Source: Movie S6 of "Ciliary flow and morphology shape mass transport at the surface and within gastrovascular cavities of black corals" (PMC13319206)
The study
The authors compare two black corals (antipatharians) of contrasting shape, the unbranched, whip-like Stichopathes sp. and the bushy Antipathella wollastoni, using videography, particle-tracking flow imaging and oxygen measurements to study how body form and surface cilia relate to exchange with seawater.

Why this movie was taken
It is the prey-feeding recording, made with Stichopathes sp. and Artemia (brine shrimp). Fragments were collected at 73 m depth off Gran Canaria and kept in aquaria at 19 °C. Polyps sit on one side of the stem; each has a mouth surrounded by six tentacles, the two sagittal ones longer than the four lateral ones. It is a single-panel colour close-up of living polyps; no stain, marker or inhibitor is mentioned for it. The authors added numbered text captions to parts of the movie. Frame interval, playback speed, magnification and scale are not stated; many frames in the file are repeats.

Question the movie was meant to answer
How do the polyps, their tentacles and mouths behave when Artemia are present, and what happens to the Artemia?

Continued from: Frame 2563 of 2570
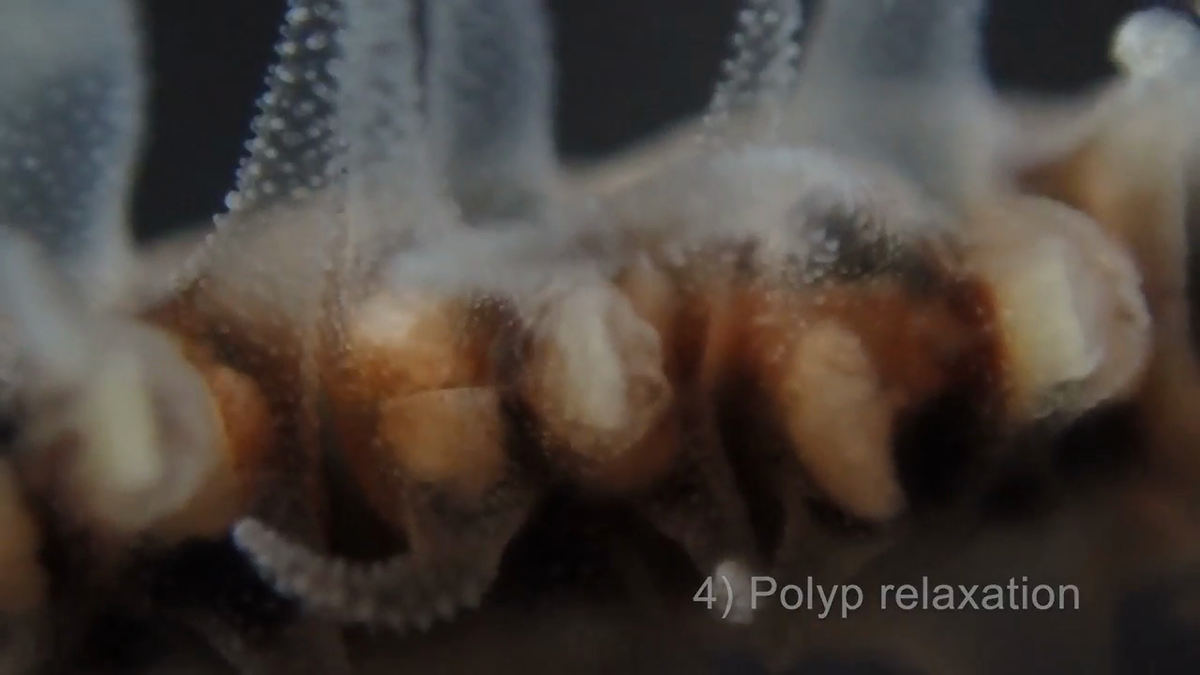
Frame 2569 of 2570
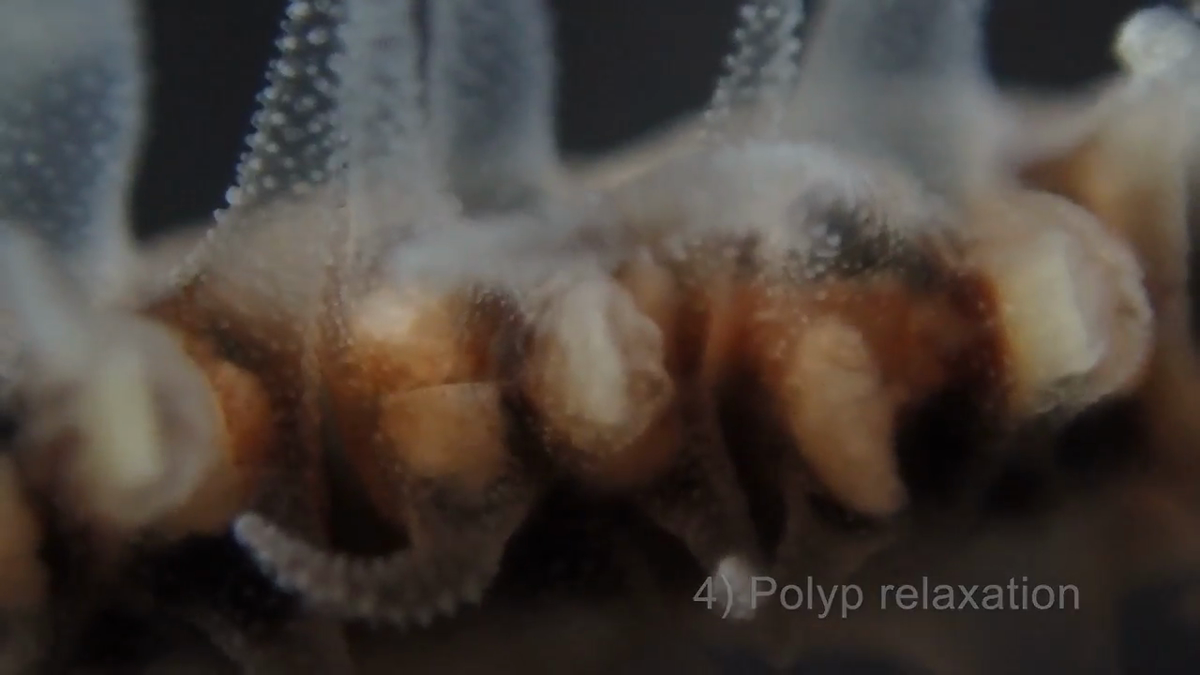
The polyps do not visibly change over these last few frames. The central polyp keeps its lips pressed together, the hollows in its lip wall persist, and the tentacle that made the catch still shows only its blunt tip below the mouth. The slight overall dimming affects the caption too, so it is the film fading out rather than tissue blanching or contracting.

So short an interval can't show whether the sealed mouth and contracted tentacles are a lasting digestive posture or just a slow stage of relaxation. It does show that the movie ends before the catching tentacle has visibly returned to fishing, with no prey rejected in view. Swallowing therefore remains the best explanation for the Artemia's disappearance, while its passage into the gastric cavity and digestion stay unobserved.

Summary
Each Stichopathes polyp can feed for itself: stinging tentacles hold prey, muscle moves tentacles and oral cone, and lips admit food to the pharynx. The polyps begin expanded, with closed mouths (frame 1). By frame 139 a lower tentacle of the central polyp has swung up from below the field with a translucent animal, very probably an Artemia, at its tip; through 211 its oral cone turns toward it. The neighbour's tentacles join in (211–745). The prey stays fastened to the catching tentacle and keeps moving its limbs, coming free by 1207 uneaten. It then moves to the oral cone while nearby tentacles give no visible push (1213–1363), and the lips fold around it (1399). The mouth starts opening by 1441, gapes most widely soon after and draws in on the prey by 1555, is a clean almond-shaped slit by 1747, and narrows by 1873 to a thin slit that then seals (2131). The catching tentacle lowers, but its visible tip is still bunched at the end (2569). Muscle probably drives the cone, lip and tentacle movements; nematocyst discharge, cilia and digestion are not visible. Frame numbers give order only, since real time is unknown.

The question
The movie answers it largely. One tentacle contracts with its catch, the mouth turns toward it, the lips open and later seal, and most other tentacles keep their own postures (139–211, 1441–1873). The Artemia is held, carried to the oral cone and very probably swallowed: its golden body stays visible on the cone (1363), lies in the open mouth (1441–1555) and is gone when the lips close, with nothing rejected by 2569. The final passage fell during a loss of focus (1555–1747). Capture by nematocysts rests on the authors' caption. Ciliary transport is plausible because the prey advances without a tentacle stroke while the catching tentacle sinks away (1213–1273), but the animal's own limb movements, local flow or a strand from the cone are not excluded. This is one event, without a prey-free control.

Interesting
1. The oral cone starts turning before the tentacle reaches it (139–211). Nerve signals or prey chemicals could direct it. I am confident of the order, not the cause. Prey extract, inert beads and local touch, compared with and without a neuromuscular blocker, could separate them.

2. The neighbour's tentacles move around the catch, yet its mouth shows no clear response (211–745). Polyps may share restraint while one swallows. The tentacle movement is clear; cooperation is a guess, since direct prey contact would suffice. Touching one polyp's tentacle with prey kept away from neighbours, over many trials with prey-free controls, would test for signalling between polyps.

3. The prey travels to the mouth while still moving, after parting from the catching tentacle (1207–1363); a strand links the tentacle to the cone again only once the prey has arrived (1363–1441). I am confident of that order, but not of what carries the prey. Freshly killed Artemia, tracer particles beside them and mucus staining would separate ciliary flow from struggling and from pulling.

